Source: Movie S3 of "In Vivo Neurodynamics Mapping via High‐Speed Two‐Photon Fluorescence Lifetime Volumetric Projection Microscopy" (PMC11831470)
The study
The authors build a fast two-photon microscope that records fluorescence intensity and fluorescence lifetime together, using an elongated Bessel focus and deep-learning image enhancement, and test it in cultured cells, living zebrafish and mouse brain.

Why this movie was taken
It tests the method on microglia in the brain of a living, anaesthetised larval Tg(pu1: eGFP) zebrafish (4 days post-fertilization) after thermal injury with an 800 nm femtosecond laser (40 mW, 5 min). Microglia express eGFP. Left: intensity (grey), with coloured lines that appear to be tracks of individual cells. Right: lifetime, colour-coded from 1.5 ns (blue) to 3.5 ns (red); lifetime can report on the fluorophore's surroundings. Arrowheads mark a region of interest containing microglia. Each frame is a projection of a volume about 35 µm deep, one every 5 s for about 250 s; the clock is min:s. Scale bar 50 µm.

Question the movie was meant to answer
What do microglia do after the injury, in position, shape and eGFP lifetime, and does this differ between cells?

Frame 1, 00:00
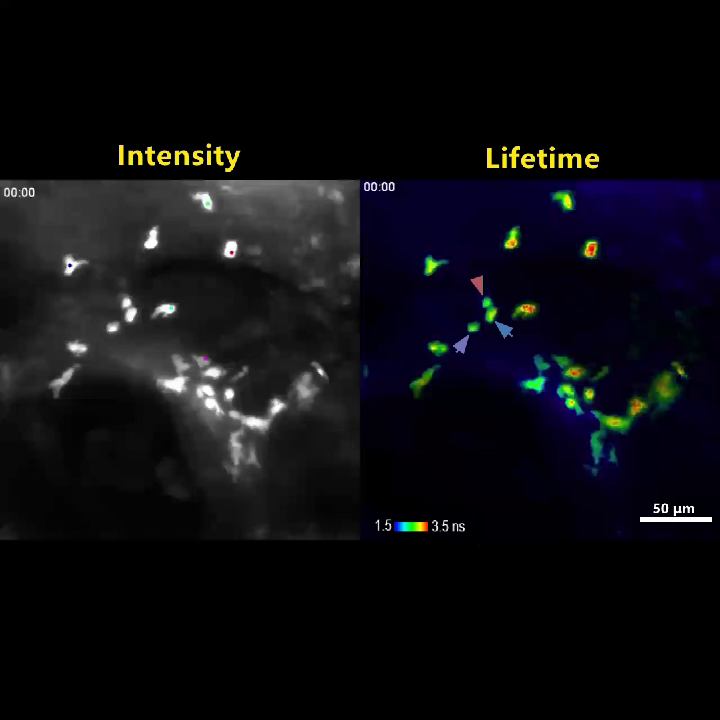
Microglia are the brain's resident phagocytes. In larval zebrafish they descend from macrophages that colonise the brain in the first days of life, and they normally survey tissue with motile processes and clear dying neurons. In other injury studies, signals from damaged cells such as ATP make microglia extend processes or crawl toward the lesion, driven by actin remodelling. This experiment asks whether heated tissue provokes such behaviour, and whether eGFP lifetime changes with it. The pu1 promoter marks the myeloid lineage, so some labelled cells could be macrophages or neutrophils.

The injury has already been made, so this is a starting point for tracking rather than an uninjured baseline. The paper's legend places the heating in the arrowheaded region, although its outline is not drawn. The population is mixed: several cells are compact with few visible processes, others are elongated or carry a short protrusion, and many crowd along a tissue border about 80 µm from the arrowheads. That crowding is probably usual residence, since labelled cells also line a tissue border in the study's uninjured larva. The three arrowheaded cells are small, rounded and close together at about 2.5-2.8 ns; heat may have rounded or damaged them, or they may simply be compact. A larger neighbour has a longer-lifetime core. Lifetime thus already differs between and within cells, perhaps reflecting the local environment of eGFP, although background light mixed into dim or thin regions could also shift it.

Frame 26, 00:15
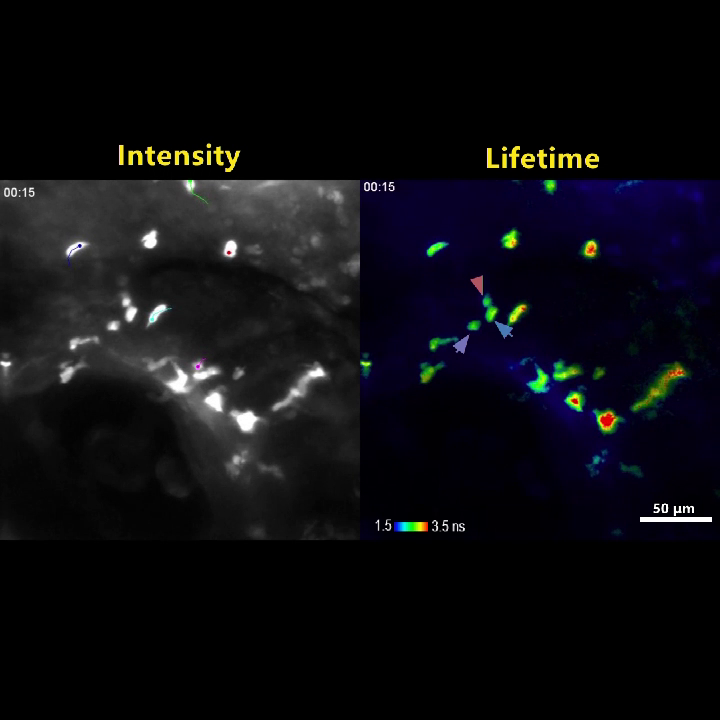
Some of the eGFP-positive cells are crawling while their neighbours hold still, so the response differs between cells. The starting cell with short protrusions at the far side of the field has drawn itself into a smooth crescent and advanced about 15 µm. Another has almost left the field, and the elongated cell beside the arrowheaded trio has bent and pushed out a pointed tip, probably by polarised actin assembly. The trio and a rounded long-lifetime cell barely move, which rules out whole-tissue drift. The two crawlers end 6-7 µm farther from the heated, arrowheaded region, and only the bent cell points its tip that way, so attraction is not evident yet.

By this clock the fastest cells cover roughly 1 µm/s. In other larvae, microglial processes advanced toward a laser-cut injury at about 0.18 µm/s (PMC11487088), and neutrophils on the injured heart crawled at about 4 µm/min (PMC7604347), so identity and timing need caution.

Along the border, separate cells give way to fewer, bulkier bodies, one with a strikingly long-lifetime core; clustering, rounding or overlap in depth could explain this. Lifetime does not simply follow motility: the crescent and the stationary trio both stay intermediate.

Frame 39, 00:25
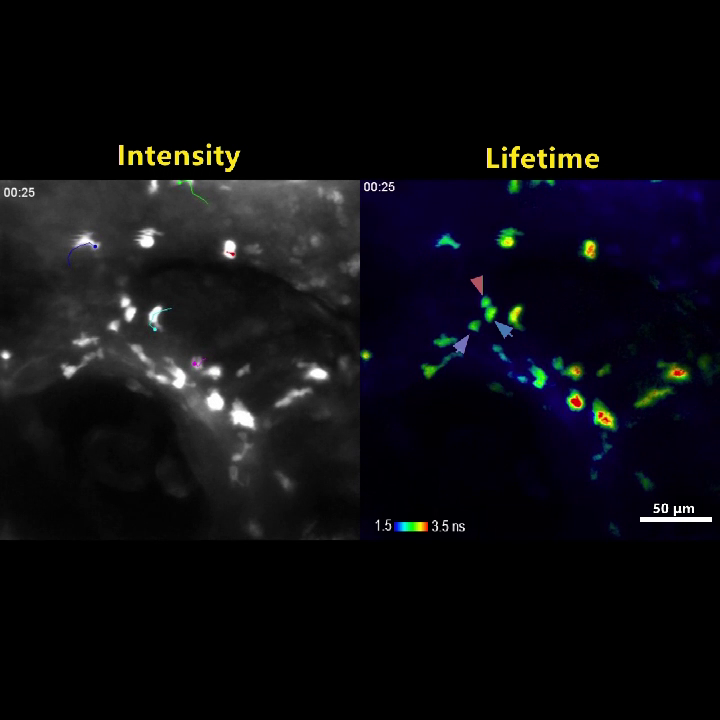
The myeloid cells keep remodelling individually, and the bulky shapes along the border now resolve into smaller parts. The long body at the far end of the border separates into a compact piece with a long-lifetime core and a dimmer, intermediate-lifetime streak. Nearby, a clump opens into a chain of short bodies with lower lifetimes. Separation this quick makes stable clustering less likely than brief contact or overlap in depth, though one cell thinning in the middle could also look divided.

The border cell with the strikingly long-lifetime core elongates as that core shrinks and becomes patchy, so the signal varies within a cell over seconds; spreading or altered overlap could explain this. Beside the trio, the bent cell curls further and its leading tip turns, probably by redirecting actin assembly. The trio remains in place at intermediate lifetime.

The former crescent looks ragged and shorter in lifetime, but the sideways streaking it shares with a neighbour suggests motion during scanning, so neither change is secure.

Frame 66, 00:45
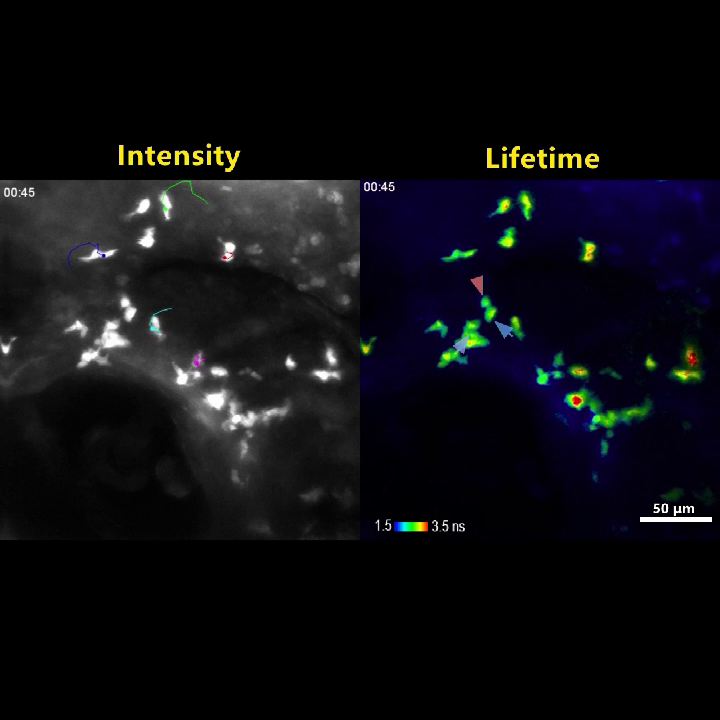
The myeloid cells are now making and breaking contacts within seconds, and the arrowheaded trio no longer looks alike. Two of its cells stay small, rounded and at intermediate lifetime, while the third is lost in the outline of a branched group that by 00:45 has drawn into a bulky cluster. The nearby border chain empties meanwhile, so its cells probably crawled in: labelled area within about 40 µm of the heated trio rises to about 1.8 times its starting value. That fits recruitment to the heated region, although chance traffic in one field, or process spreading, could do the same.

Elsewhere contacts dissolve: the cell that had nearly left the field has turned back, touched a neighbour and separated again. The former crescent has slowed and stretched into a spindle with two thin tips, its lifetime intermediate again, so the earlier shortening was probably transient or motion-related. The rounded stationary cell has put out a thin process without moving its body, more like surveillance than migration.

One border cell loses its long-lifetime core as it meets the dim streak, while its rounded neighbour keeps its own.

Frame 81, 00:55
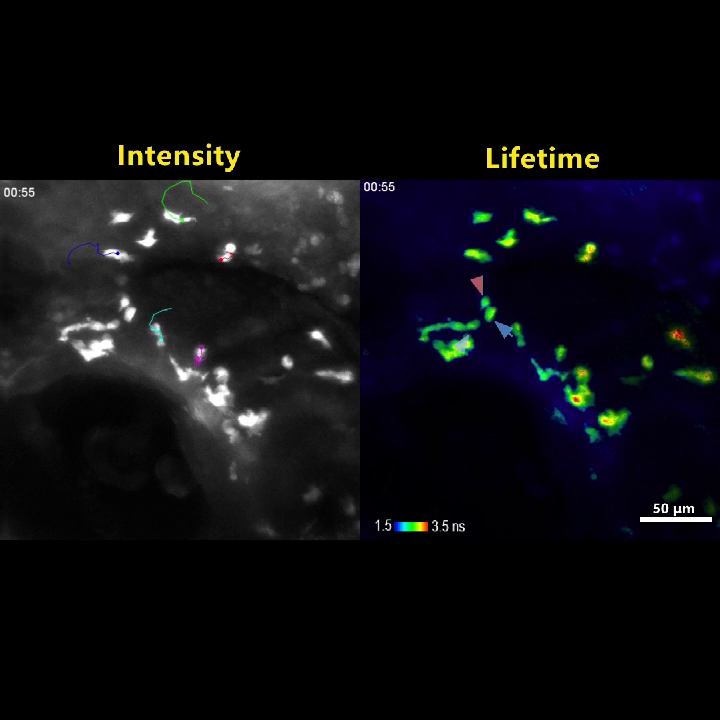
The myeloid cells keep their contacts brief, and the bulky cluster that hid the third arrowheaded cell has already come apart. By 00:55 it is a strand about 40 µm long, still touching the third cell's place, beside a separate broad body, so loose contact or depth overlap fits better than stable aggregation. The other two arrowheaded cells stay round, still and at intermediate lifetime.

Along the border, the extended body pulls in to roughly half its length and gains a long-lifetime core, probably as actomyosin contraction gathers cytoplasm. Its rounded neighbour loses some of its core while meeting another cell. Signal mixing through a changing thickness could explain both. By contrast, the long-lifetime cell at the far side moves off from its partner with its core intact, so this state can travel with a crawling cell.

The former crescent resumes crawling, and the returning cell completes its U-turn behind a new leading tip. The stationary cell's thin process has retracted, consistent with probing.

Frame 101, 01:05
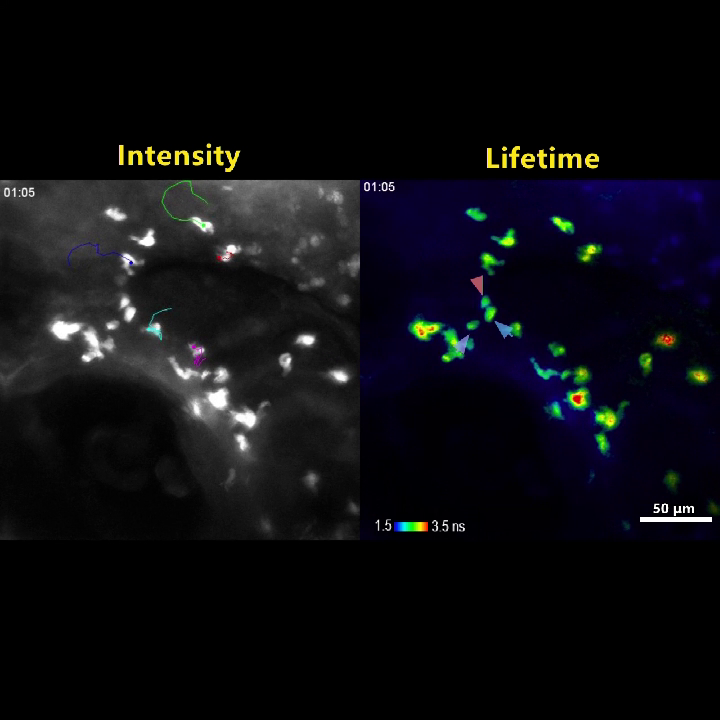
The myeloid cells switch between stretched and compact shapes within seconds, and lifetime often changes with shape. By 01:05 the long strand has pulled in to its end farthest from the trio, forming a bulky body with long-lifetime patches, probably as actomyosin contraction gathers its cytoplasm. The central border cell's core also enlarges, whereas its neighbour loses its core while putting out a hooked process as a smaller body separates beside it. Thick regions may simply be less diluted by background, so a metabolic change is not required.

The strand's withdrawal exposes a small, rounded, intermediate-lifetime body beside the trio's other two cells. It is probably the third arrowheaded cell, unmoved, so the strand had touched or overlain it rather than joined with it.

The former crescent advances about 12 µm toward the trio and splays into blunt protrusions, while the returning cell crawls about 15 µm away from it, still showing no common target.

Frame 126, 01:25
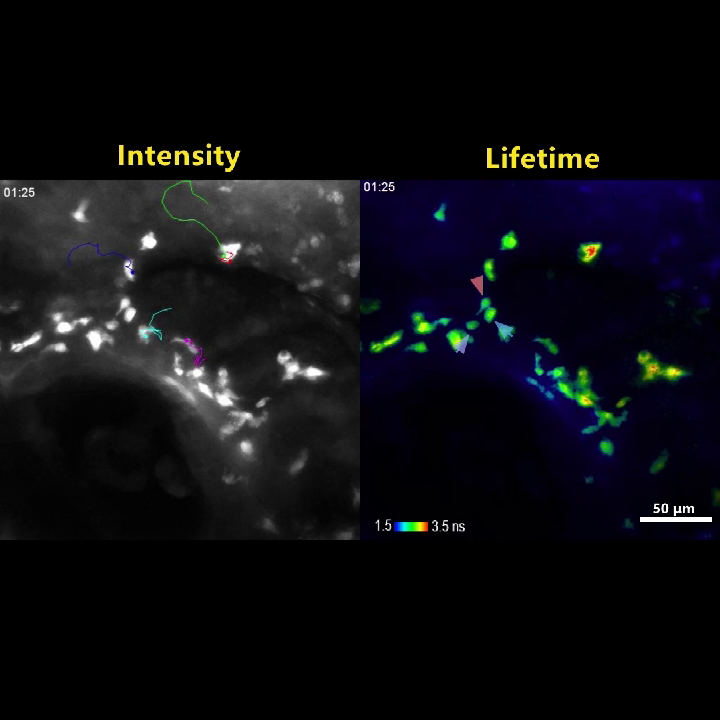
The myeloid cells keep forming new contacts, and the cell that made the U-turn now runs straight into a nearly stationary neighbour. It covers about 25 µm, joins it by 01:20, and at 01:25 the pair is a single compact outline with a new long-lifetime core. Contact, or overlap in depth, could raise lifetime by thickening the signal over background.

That cannot be the whole rule. On the far side of the dark region, three separate cells converge, yet the strongest long-lifetime core there fades to a broader, moderately long signal. The central border cell and the strand-derived body also lose their cores as they elongate or break into smaller bodies between 01:20 and 01:25, as dilution by thinning would predict.

The former crescent has slowed near the trio, drawing its blunt protrusions into a smooth spindle. A border cell extends a thin, curved process, probably by actin assembly. The trio stays put at intermediate lifetime, so the difference in behaviour persists.

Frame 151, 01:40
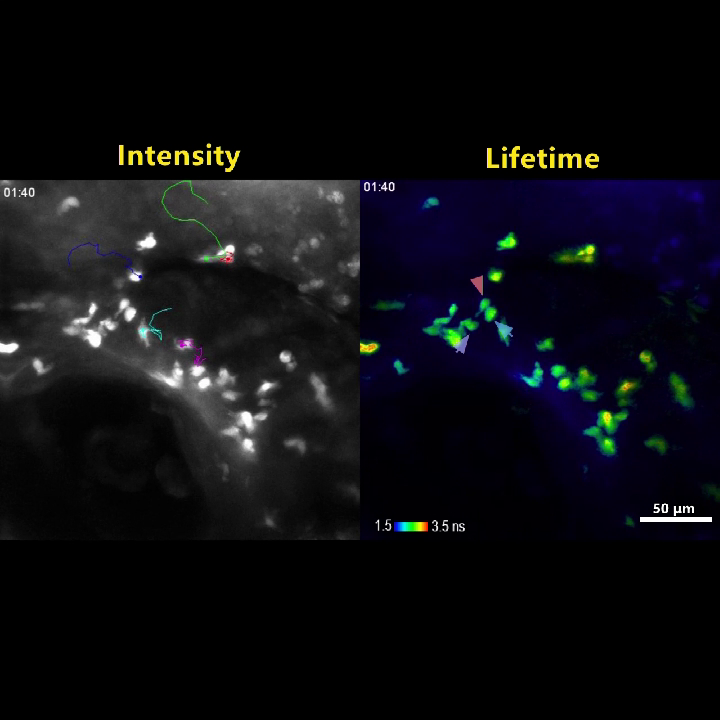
The myeloid cells are separating again, so the contacts seen at 01:25 were temporary. The cell that made the U-turn begins to emerge from its stationary partner by 01:35 and by 01:40 stretches about 10 µm away as a dim streak, probably pulled out by actin-driven protrusion, though motion during scanning could exaggerate its length. The pair's long-lifetime core disappears, as expected if contact or overlap had thickened the signal.

Beyond the dark region, the three converged cells come apart by 01:35. One becomes star-shaped, then draws into a dim rod about 25 µm long at intermediate lifetime. Its compact, elongated former partner carries a long-lifetime core while isolated, so contact is not required, and that core shrinks by 01:40 as the cell's body narrows.

The former crescent rounds up after only a short advance. The central border chain opens into compact bodies, while the arrowheaded trio stays in place at intermediate lifetime, so motility still differs between close neighbours.

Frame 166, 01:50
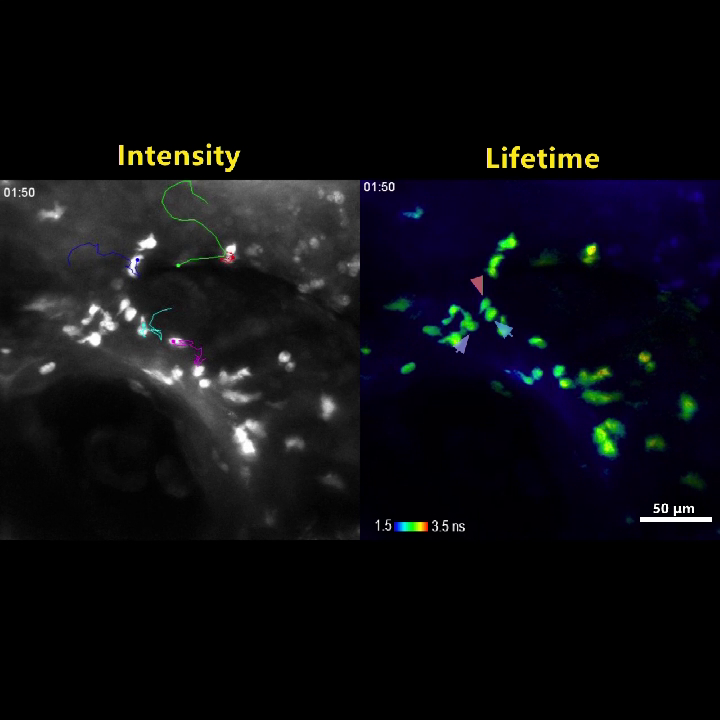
The U-turn cell has completed its separation from its stationary partner, crawling about 20 µm farther at roughly 10 µm per 5 s. It dims as it goes, probably by thinning or leaving the imaged depth. This speed deepens the earlier doubt about identity and timing. The partner, now alone, is back near 3.0 ns, about its level before the visit and below the pair's roughly 3.4 ns, as expected if contact or overlap had added the extra length. Across the whole field, signal above 3 ns has almost vanished by 01:45-01:50, even from the brightest cells, so thinning alone may not explain this loss.

The former crescent reverses: it stretches away from the trio and by 01:50 almost touches the cell behind it, probably by building a new actin front. A border cell crawls the other way, drawing into a smooth spindle closer to the trio, so still no shared target appears.

Beyond the dark region, the dim rod shortens into a compact body, while its long-lifetime former partner becomes ragged and probably joins the central border chain. The bodies at the chain's far end gather into a lobed cluster, yet their long-lifetime core weakens. The trio barely moves.

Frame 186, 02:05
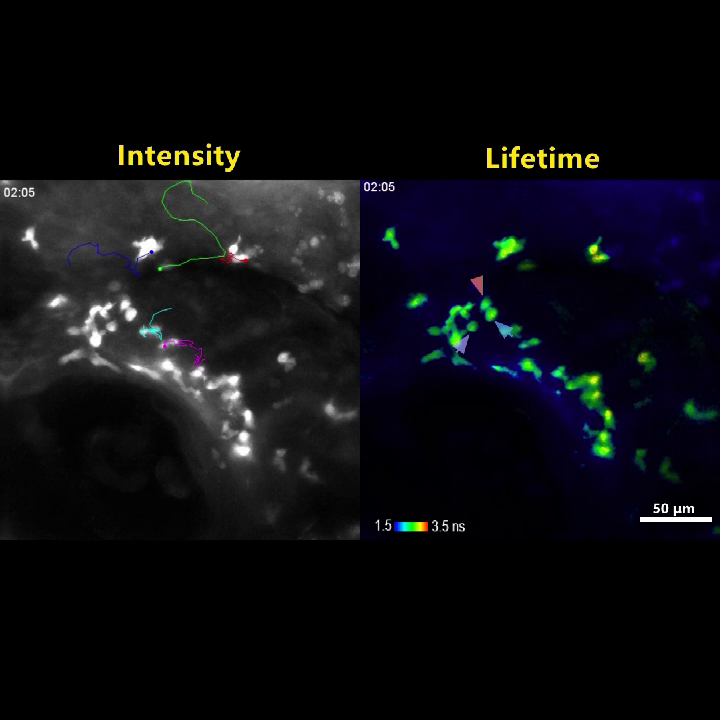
The myeloid cells keep trading contacts, and the former crescent now reaches the cell behind it: the two abut by 02:00 and form one broad, ragged body by 02:05. That pair stays mostly at intermediate lifetime, so contact, or overlap in depth, does not reliably create a long-lifetime core. The U-turn cell's former partner keeps a moderately long core, near 3 ns, while extending an upward process and a broad foot, probably built by actin; the core itself may stay thick.

The U-turn cell crawls about 12 µm by 02:00, then nearly stops, so its run is intermittent.

Near the trio, the neighbouring group opens into a ring that breaks by 02:05, leaving the third arrowheaded cell rounded and distinct; all three remain in place. Along the border, two thin spindles meet end to end on the trio's side, perhaps guided by the tissue edge. With such arrivals, labelled area within about 40 µm of the heated trio climbs to about 1.9 times its starting value, again consistent with recruitment. Farther along, the elongated bodies round up by 02:00, then join the loosening lobed cluster in a near-continuous row with patchy long lifetimes.

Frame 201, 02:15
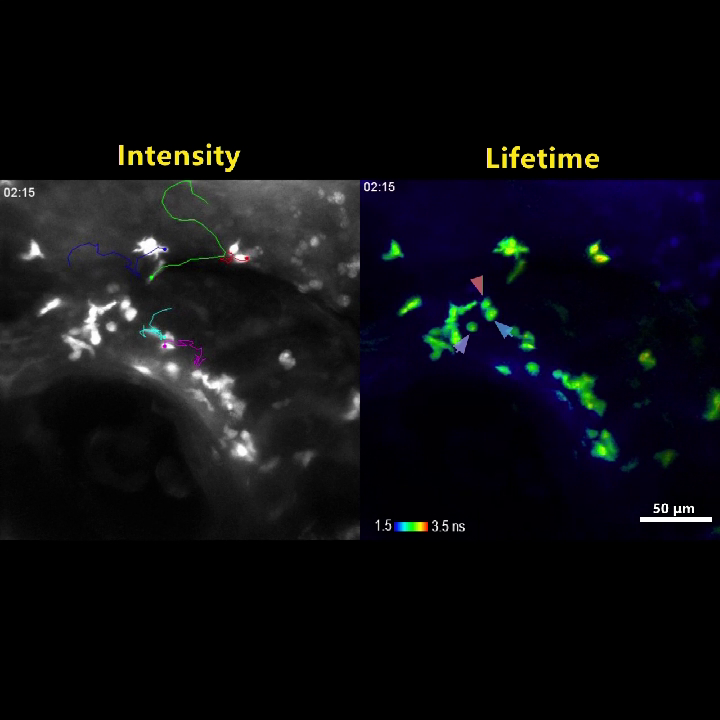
The myeloid cells keep breaking and remaking contacts, and the near-continuous border row splits into two clusters by 02:10, so it was another short-lived grouping. Closer to the trio, a trailing border cell draws in its tail and rounds up with a longer-lifetime core at 02:10. By 02:15 it is still round but dimmer and the core has gone, as background mixing would predict.

The two thin spindles fold together by 02:10, then become a branched body against the group beside the trio, probably through contraction followed by new actin-driven protrusions. Labelled area around the heated trio reaches about twice its starting value, so cells gather there on balance even though single contacts dissolve. The trio itself stays put at intermediate lifetime.

The former crescent appears to pass alongside or over its partner, its tracked position shifting about 10 µm to the pair's far side; the two outlines are merged, so which cell is which is uncertain. The U-turn cell advances about 9 µm, then stretches at 02:15 as it turns in the trio's general direction; one turn is not evidence of guidance. Its old partner keeps its core.

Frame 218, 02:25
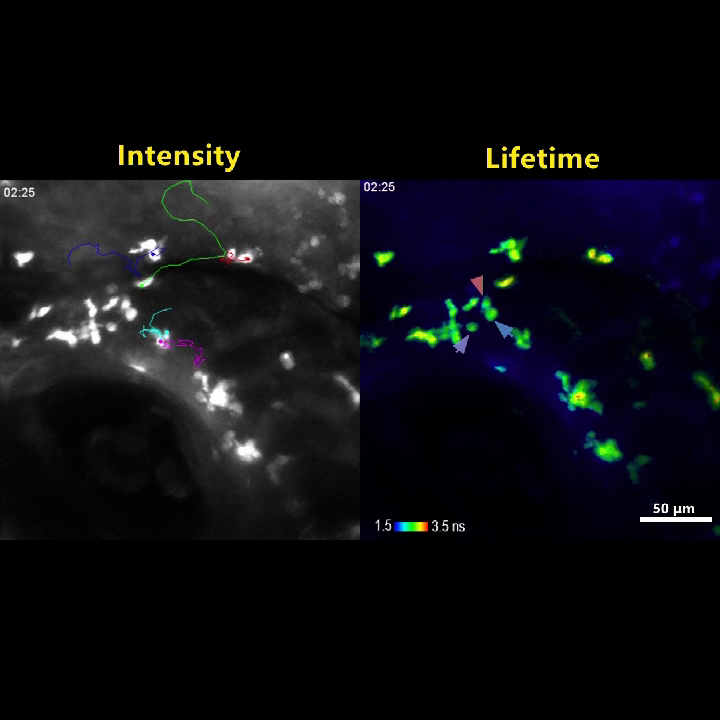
The myeloid cells are tightening back into compact shapes, and several gain long-lifetime cores as they do. The U-turn cell draws in its dim streak by 02:20 and, after about 8 µm, is a short, bright spindle with a long-lifetime core, probably through actomyosin retraction of its rear. Its course still points toward the trio, but over too short a run to show guidance. Along the border, the elongated chain gathers by 02:25 around a bright body with the longest-lifetime core there; both cases fit thicker cytoplasm diluting background less.

The U-turn cell's old partner withdraws its upward process and flattens into two lobes, each keeping a long lifetime, while the former crescent's tracked position shifts back into its pair. The two tracked cells near the trio crowd together.

The rounded border cell that dimmed at 02:15 is gone by 02:20, so it was probably leaving the imaged depth. The branched group beside the trio breaks an arm, yet the trio stays still at intermediate lifetime.

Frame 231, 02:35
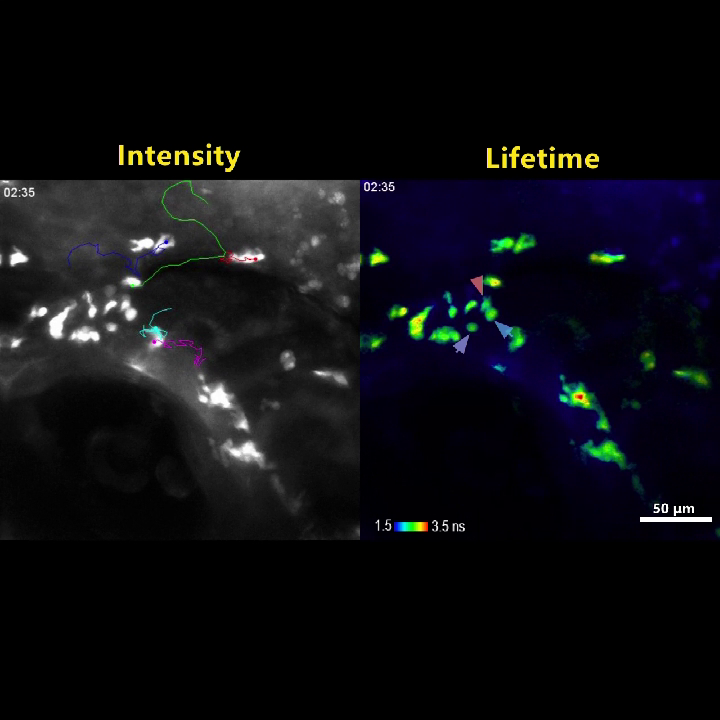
The myeloid cells are loosening their groups again, each at its own pace. The branched group beside the trio draws into an L-shaped body with a long-lifetime corner by 02:30. By 02:35 it has split into an upright, curved cell that keeps a longer-lifetime patch and a separate flat body, so the branches were probably neighbours in contact or overlapping in depth. The former crescent's pair pushes out an arm, then opens into two bodies at intermediate lifetime.

Along the border, the brightest body strengthens its long-lifetime core even as its outline narrows and it sends a tail toward the next cluster. Overall compaction is therefore not required, although the core itself may stay thick. Its neighbour spreads without gaining a comparable core.

The U-turn cell advances about 6 µm, still compact and long in lifetime. It now skirts the heated trio at about 24 µm rather than heading straight in, so guidance stays uncertain. Beyond the dark region, another cell crawls about 15 µm in from the field's edge. The trio stays put.

